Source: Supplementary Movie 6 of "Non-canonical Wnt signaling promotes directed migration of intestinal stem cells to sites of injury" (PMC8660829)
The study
The authors dissect intestines from adult female flies, keep them alive in culture medium and film ISCs under resting conditions and after tissue damage, caused either by feeding pathogenic bacteria or by a laser.

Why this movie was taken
It shows the local-damage condition; a separate movie of an undamaged intestine is its control. A two-photon laser was used to make a wound about 30 µm across in the posterior midgut (R4 region). No RNAi or drug is mentioned for this movie. ISCs express a cytoplasmic fluorescent protein (called GFP in the movie legend, eYFP in the main text), shown in white on black; other cell types are not labelled. Single panel, two-photon microscopy, one frame every 10 min. Ablation took place 30 s before the second time point. Printed clock is hours:minutes:seconds, from 00:10:00 to 02:50:00 in the usable frames. The field is 137 x 137 µm; the wound is not marked.

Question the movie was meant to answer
What, if anything, do ISCs do in shape and position after a local laser wound?

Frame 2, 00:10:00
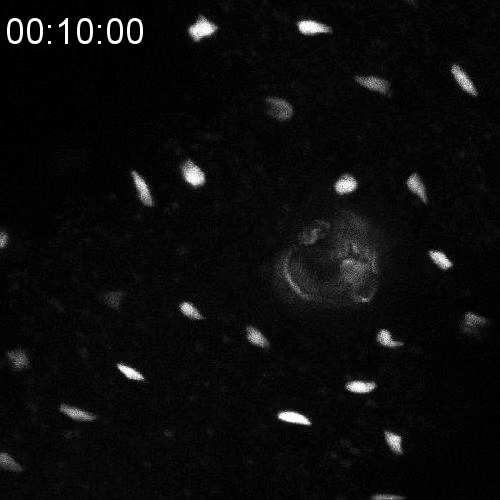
The posterior midgut is a one-cell-thick epithelium made mostly of large absorptive enterocytes, with scattered hormone-secreting enteroendocrine cells. Small stem cells sit at its base, against the basement membrane and the visceral muscle beneath. Only the ISCs carry the cytoplasmic fluorescent protein, so the dark expanses between them are tissue, mainly enterocytes. In earlier work, stressed enterocytes released the cytokine Upd3, and EGF-family ligands, one of them made by the visceral muscle, also drove ISCs to divide and replace losses (PMC3022776). This experiment asks whether ISCs also respond physically, by changing shape or moving toward damage.

The epithelium has just been injured, about 30 s earlier. The faint, broken ring with hazy material inside is probably the wound. It is about 28 µm across, and its glow is probably autofluorescence from burnt tissue rather than ISC reporter. No labelled ISC lay at this site in the frame before ablation (00:00), so the laser probably destroyed none.

Since that earlier frame the tissue has contracted: ISCs on opposite sides of the wound moved inward by up to about 10 µm, and the sheet between them lost roughly a tenth of its area. The two dozen or so ISCs are separate, compact ovals or spindles, mostly under 10 µm long, but some of this compactness may be passive; the ISC just above the wound went from about 10 to 7 µm. One near the wound has a short, hooked extension pointing away from the damage, on the side where it already had a tail. The ISCs show no shared orientation toward the wound, so this frame is a fair baseline for orientation but a slightly contracted one for shape and position.

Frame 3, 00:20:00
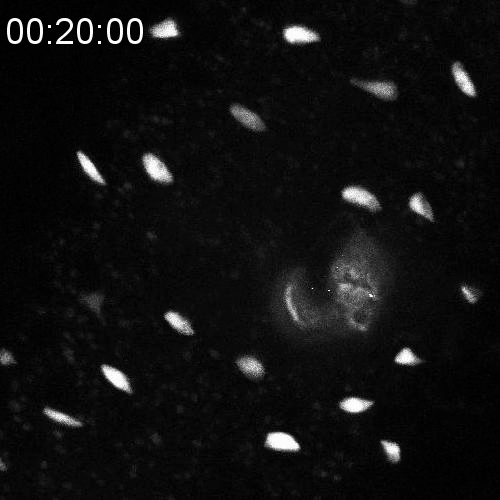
The injured epithelium is being stretched back out as a sheet, with no sign yet of ISCs travelling to the damage. The area spanned by the ISCs grows by roughly 15% in these ten minutes: the two ISCs on the far left shift about 10–15 µm away from the wound, while those below it move several micrometres in the same direction as the wound itself. This reverses the contraction seen around the time of ablation, so it is probably visceral muscle relaxing or tissue recoiling, and the cells nearest the wound have not closed in.

Some ISCs have also changed shape. The rounded cell just above the wound has become an oval about 10 µm long, and the hooked cell has drawn most of its extension into a triangular body, keeping a short tip that still points away from the damage. The oval resembles that cell's length before ablation, so stretching, rotation or a focus shift explains it more simply than an early cytoskeletal response. The wound remains roughly 28 µm wide, with its autofluorescent material rearranged and no clear closure.

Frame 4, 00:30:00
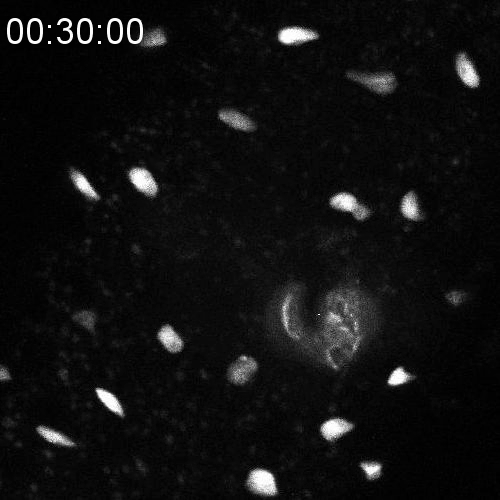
The ISCs around the wound are starting to change shape individually, though none has clearly migrated into it. The ISC just above the wound has gone from a smooth oval to a bright body with a smaller, dimmer lobe on its wound-facing side, angled rather than aimed straight at the damage. This is probably a protrusion, but a division or an overlapping neighbour could look similar. Several ISCs below have become shorter and plumper, which may be cortical remodelling or simply compression or tilting of the tissue.

The sheet is still deforming: most cells below the wound shifted about 5–12 µm in the same general direction as the wound, while those at the far top barely moved. The ISC at the wound's lower left moved less than its neighbours and ended a few micrometres closer to the wound centre, but mainly because the wound moved toward it. The lobed cell ended farther away. The wound's outer outline stays about 28 µm across, so there is no sign of contraction or closure.

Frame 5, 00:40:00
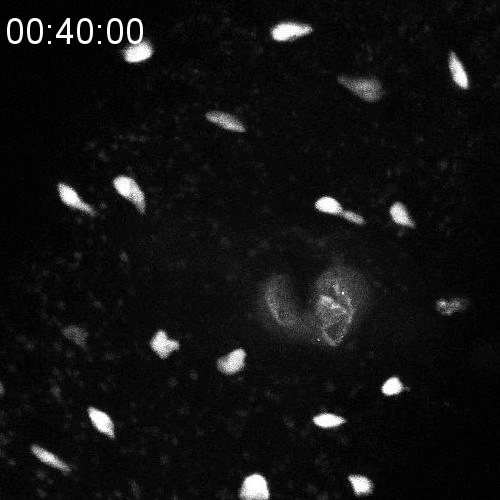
The ISCs are now pushing out protrusions individually while their bodies stay roughly in place. The cell just above the wound settles an earlier doubt: its small lobe has drawn out into a thin process about 7 µm long, still joined to the body, which fits a protrusion better than a division. It runs mostly sideways to the wound. To the wound's lower left, a smooth oval has become several-lobed and its rounder neighbour notched, each with a lobe on the wound-facing side. Two cells farther left have grown tapering tails broadly toward the damage, but some cells on the other side point away, so a shared direction is not established.

Because adjacent cells change differently, uniform stretching cannot explain this; actin-driven protrusion, probably triggered by damage signals, is likely. The sheet still deforms: the wound shifted one way while many ISCs shifted the other, bringing those above it several micrometres closer without demonstrating migration. The wound, still about 28 µm wide, is not closing.

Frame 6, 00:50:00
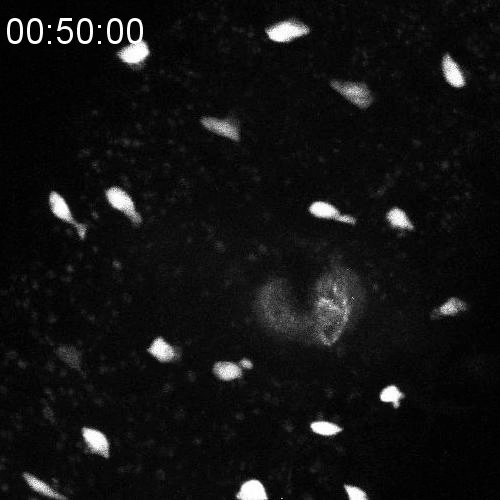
The ISCs are still probing individually, extending some protrusions while withdrawing or reshaping others, and no cell body has clearly travelled to the wound. The notched cell at the wound's lower left now has a body with a separate-looking knob, about 3 µm wide, on its wound-facing side. This is probably a protrusion or bleb with a neck too thin or out of focus to resolve; a division seems unlikely given the very unequal sizes, but is not excluded.

The far-left ISC's tail has lengthened by about 3 µm and thinned, ending in a flared tip that may be spreading on the matrix. Meanwhile the ISC just above the wound has thinned its process and shortened it by about 1 µm, and the several-lobed cell has largely smoothed out, though its dimmed lobe may simply have left focus.

Directions remain mixed: the ISC at the wound's lower right has a new short prong pointing away. The leftmost cells shifted together by about 4–5 µm, which fits tissue drift, and the wound shows no clear closure.

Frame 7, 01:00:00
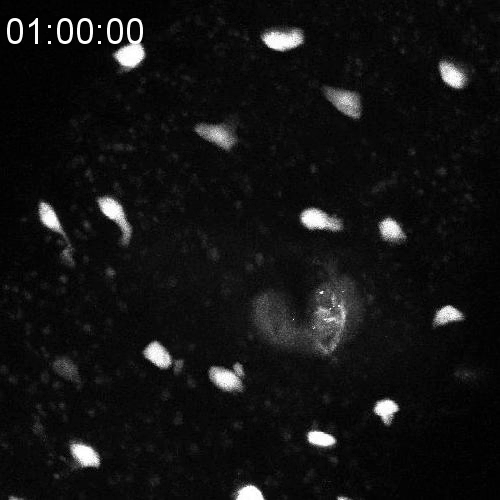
The ISCs keep remodelling their protrusions while their bodies stay put. Most cells shifted about 2–4 µm in roughly the same direction as the wound, so this is again tissue drift. The two far-left cells extended beyond that drift: their tails lengthened by about 3–4 µm, one thinning to a faint thread with a dim tip, the other curving. Both now point about 40° off the line to the wound, compared with about 10–25° when they first formed, so sustained growth does not yet mean accurate aim.

At the wound's lower left, the previously several-lobed ISC now has a dim, separate-looking knob on its wound-facing side. This suggests its lobe persisted rather than being withdrawn, probably on a neck too thin or out of focus to see. Its neighbour's knob has narrowed and lies closer to the body, which fits a labile protrusion better than a daughter cell.

The ISC above the wound has broadened its process, while the lower-right cell keeps its prong pointing away. The wound is not clearly closing; brighter specks inside are probably autofluorescent debris.

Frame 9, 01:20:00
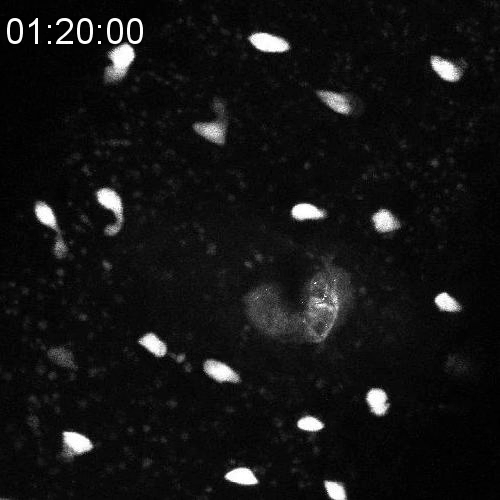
The ISCs are still extending and withdrawing protrusions rather than crawling to the wound. The left-hand of the two ISCs at the wound's lower left now shows a thin thread running from its body to the knob seen earlier. This supports a necked protrusion rather than a daughter cell, though it heads more toward the neighbouring ISC than the wound. A faint spot just beyond the knob was there before the process formed, so it is probably an autofluorescent granule in the tissue rather than part of the cell. The neighbour's knob shrank, then disappeared, leaving a smooth spindle: probably retraction, or loss of focus.

Activity reaches well beyond the wound edge. Two ISCs on the upper left progressively grew dim processes, one clearly pointing away from the damage. The far-left tails keep remodelling, one ending in a bulb, the other hooking away from the wound. The ISC above the wound shortened, and the lower-right prong merged into a notched oval.

Such turnover fits actin-driven exploration, probably stimulated by damage signals but not clearly guided by them. Bodies and wound drift together by several micrometres, without clear closure.

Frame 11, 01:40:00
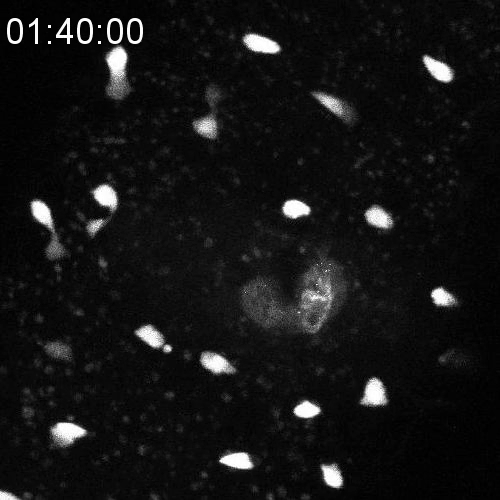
The ISCs keep reshaping around stationary bodies, and several processes have become more polarised, with a narrow neck and a broad end. The upper-left ISC stretched steadily from about 12 to 15 µm, pushing out a dim, broad foot only loosely toward the wound. Its neighbour's process thinned to a neck with a terminal knob, still pointing away. One far-left tail keeps a flared end, while the hooked tail thinned to a thread with a wedge-shaped tip that curls away from the wound. These spreading ends could be actin-rich fronts gripping matrix, though no body has visibly followed them.

Other ISCs withdrew. At the wound's lower left, the thread and dim knob gave way within ten minutes to one compact, brighter knob closer to the body, which suggests rapid retraction. The ISC above the wound lost its short prong, and the lower-right ISC became bell-shaped, with its broad base facing away.

Lower cells drew roughly 2 µm closer to the wound, but displacement rises smoothly down the tissue, which fits sheet deformation rather than homing. The wound is not closing.

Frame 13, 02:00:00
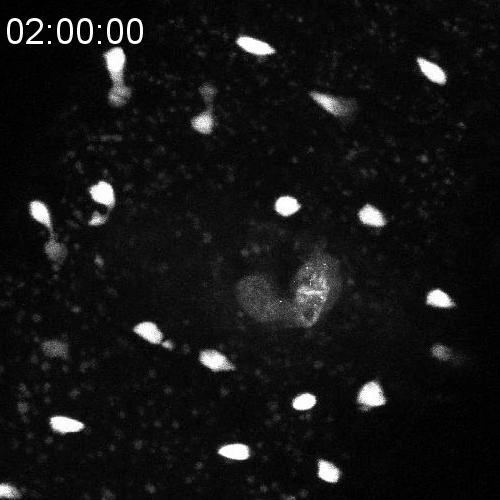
The ISCs continue to remodel their protrusions, and several broad, flared ends have now rounded into bulbs on narrow necks. The upper-left ISC lengthened from about 15 to 16 µm as its foot became a dim knob nearly as wide as the body, and the far-left cell's flared tip rounded without its thread lengthening. Cytoplasm may be flowing into these ends, or spreading edges may be losing grip. Daughter cells seem less likely, because the bulbs developed from processes and no mitotic rounding was seen, though the upper-left bulb's size keeps that possibility open.

The hooked tail is withdrawing: its tip came about 2 µm nearer its body. The lower-left corner ISC lost its side lobe within ten minutes, becoming a smooth spindle, and the ISC above the wound rounded up. On the wound's right, one ISC's point still faces away.

Bodies and wound drifted roughly 1–3 µm, with no convincing homing. The wound remains about 29 µm wide.

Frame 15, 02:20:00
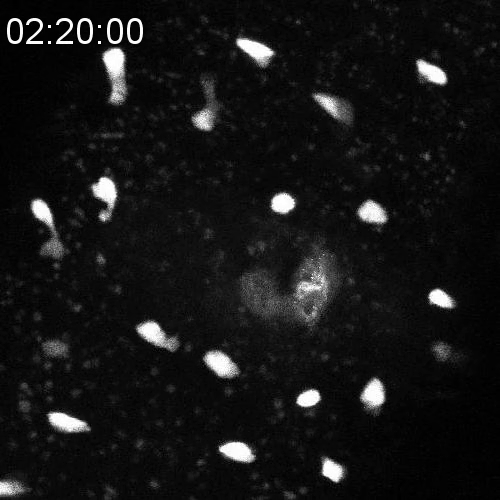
The ISCs are still recycling protrusions, and cytoplasm appears to be moving between bodies and processes. The upper-left ISC changed most: its neck thickened and its wide, dim knob narrowed into a bright, column-like process while the cell stayed about 16 µm long. That continuity favours a protrusion over the daughter cell left open earlier. The far-left bulb flattened again into a triangular foot by the end of the interval, so its rounding did not commit it to withdrawal; renewed spreading is likely, though tilt could contribute.

The hooked process kept its wedge for ten minutes, then shrank to a small knob. At the wound's lower left, one ISC steadily enlarged its knob into a broad attached lobe while its neighbour lost its point and became plump. A distant upper ISC grew a small, persistent side lobe, broadly wound-facing, but other processes still point away.

Bodies moved only about 1–1.5 µm, without convergence; the wound's slight apparent narrowing is not convincing closure.

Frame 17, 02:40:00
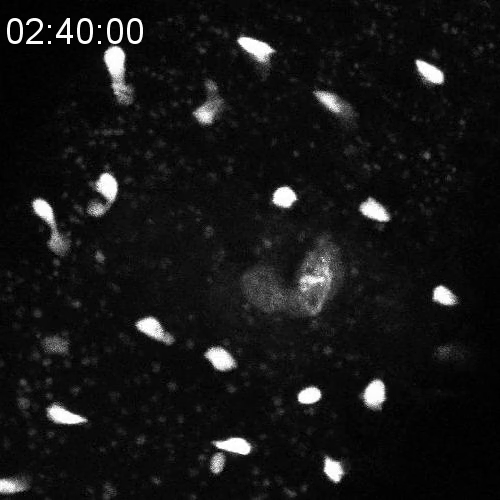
The ISCs are still remodelling individually, and a possible new contact has appeared below the wound. The spindle-shaped ISC there grew a tapering point at one end. Within ten minutes, a dimmer body, about 4 by 6 µm, appeared nearby, then moved roughly 4 µm toward both that ISC and the wound while its neighbours drifted about 1 µm. This could be the first hint of an ISC body moving toward damage, but a cell entering focus, a protrusion on an unresolved neck or a daughter cell remains possible; I see no joining bridge or mitotic rounding.

Elsewhere, the upper-left ISC stretched to about 18 µm with a flared foot at 02:30, its longest yet, before the foot rounded again and it shortened to about 17 µm. The hooked process swung outward, away from the wound, and its knob refilled to about 4 µm, so its withdrawal was not final. The far-left foot narrowed, then rounded again, while the knob at the wound's lower left shrank into a short, tapered lobe. The distant upper ISC's wound-facing lobe shrank, then re-extended as a dimmer, slightly longer one.

Most bodies moved with the sheet, and the wound, still about 27 µm wide, is not closing.

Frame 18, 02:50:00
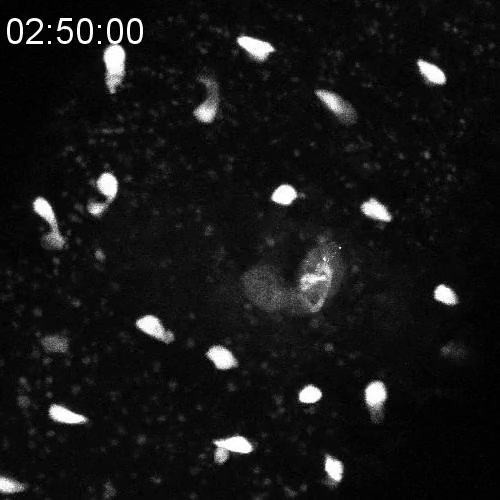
The ISCs are still exploring through turnover of protrusions rather than travelling as whole cells. The upper-left ISC lost its dim end, shortening from about 17 to 13 µm, while its neighbour drew a broad process into a slender, curved one that still points away from the wound. The distant upper ISC's wound-facing lobe has shortened, losing its dim outer part by withdrawal or loss of focus but keeping its bright base. New growth is not aimed either: the ISC above the wound put out a 1–2 µm sideways nub, and one below it on the right extended about 3 µm away from the damage.

The dim body moved another 2–3 µm and now touches the spindle-shaped ISC. A bulb being reeled in on an unseen neck therefore becomes more plausible, but cell contact remains possible.

Bodies barely moved, and the 27 µm wound remains open. Over nearly three hours this movie shows ISCs becoming protrusive without clear homing; attributing that to injury needs the undamaged control.

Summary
ISCs sit singly at the base of the midgut epithelium, ready to replace lost enterocytes. At 00:10, about 30 s after wounding, they were compact ovals and spindles, in a sheet that had contracted by about a tenth in area since the pre-wound frame. By 00:20 it had stretched out again by about 15%, and it went on shifting until 00:40, probably through muscle activity or recoil, moving the ISCs passively. From 00:30, and clearly by 00:40, individual ISCs changed shape differently from their neighbours, which points to activity within the cells, probably actin-driven. The ISC above the wound extended a process about 7 µm long, then withdrew it and had rounded by 02:00. Two far-left ISCs built thin tails with flared or bulbous ends that were repeatedly remodelled from 00:40 to 02:50. The upper-left ISC stretched to about 16 µm by 02:00 and 18 µm at 02:30, then shortened to 13 µm by 02:50. Cell bodies largely moved with the sheet. No labelled cell was seen entering the wound, no division was confirmed, and the autofluorescent wound stayed about 27–29 µm wide to the end.

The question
The movie answers partly. For shape, the answer is clear: many ISCs change from compact cells (00:10) to cells that repeatedly extend, reshape and withdraw protrusions (00:40, 01:20, 02:00, 02:50). In the companion movie of an undamaged gut, most ISCs kept compact or tapered outlines for 2 h 20 min; irregular, necked outlines made up about 2–5% of cell observations there and 11–21% here. Some control ISCs carried thin tails throughout, so a tail alone is not a damage response. This supports an injury effect, but with one gut of each kind and different image contrast it does not prove it. For position, I see no convincing migration. Between 00:40 and 02:50 the two ISCs above the wound came about 4–6 µm closer to its centre, but distant ISCs above them came up to about 11 µm closer, while those to its right and lower right ended farther away, as expected if the wound drifted relative to the sheet. Protrusion directions were mixed: the far-left tails began within about 10–25° of the wound and then swung well off it, and others pointed away throughout. Slow homing could be hidden by this drift or need longer filming.

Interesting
First, some of the most persistent protrusions belong to ISCs roughly 50–85 µm from the wound, while the one just above it rounded up. Yet one ISC about 40 µm away also kept a lobe from 01:00 to the end, so distance alone does not sort the cells. This could mean a spreading signal, local inhibition, or a general effect of culture or imaging. I am confident that distant cells respond, not of a trend with distance or its cause. Filming mock-ablated guts and plotting protrusiveness against distance would test it.

Second, protrusions alternate between flared feet and bulbs on thin necks, and the far-left bulb flattened and rounded again. Cytoplasm may move through the neck as adhesion changes. I am fairly sure of the shape cycle and unsure of the mechanism. Actin and membrane reporters filmed every few seconds, with Arp2/3 or myosin inhibition, would help.

Third, a dim body appeared below the wound at 02:30, moved about 4 µm by 02:40 and touched a spindle-shaped ISC at 02:50. It could be a retracting bulb, another cell or a daughter, and my confidence is low. Deeper z-stacks with nuclear and membrane markers would distinguish these.

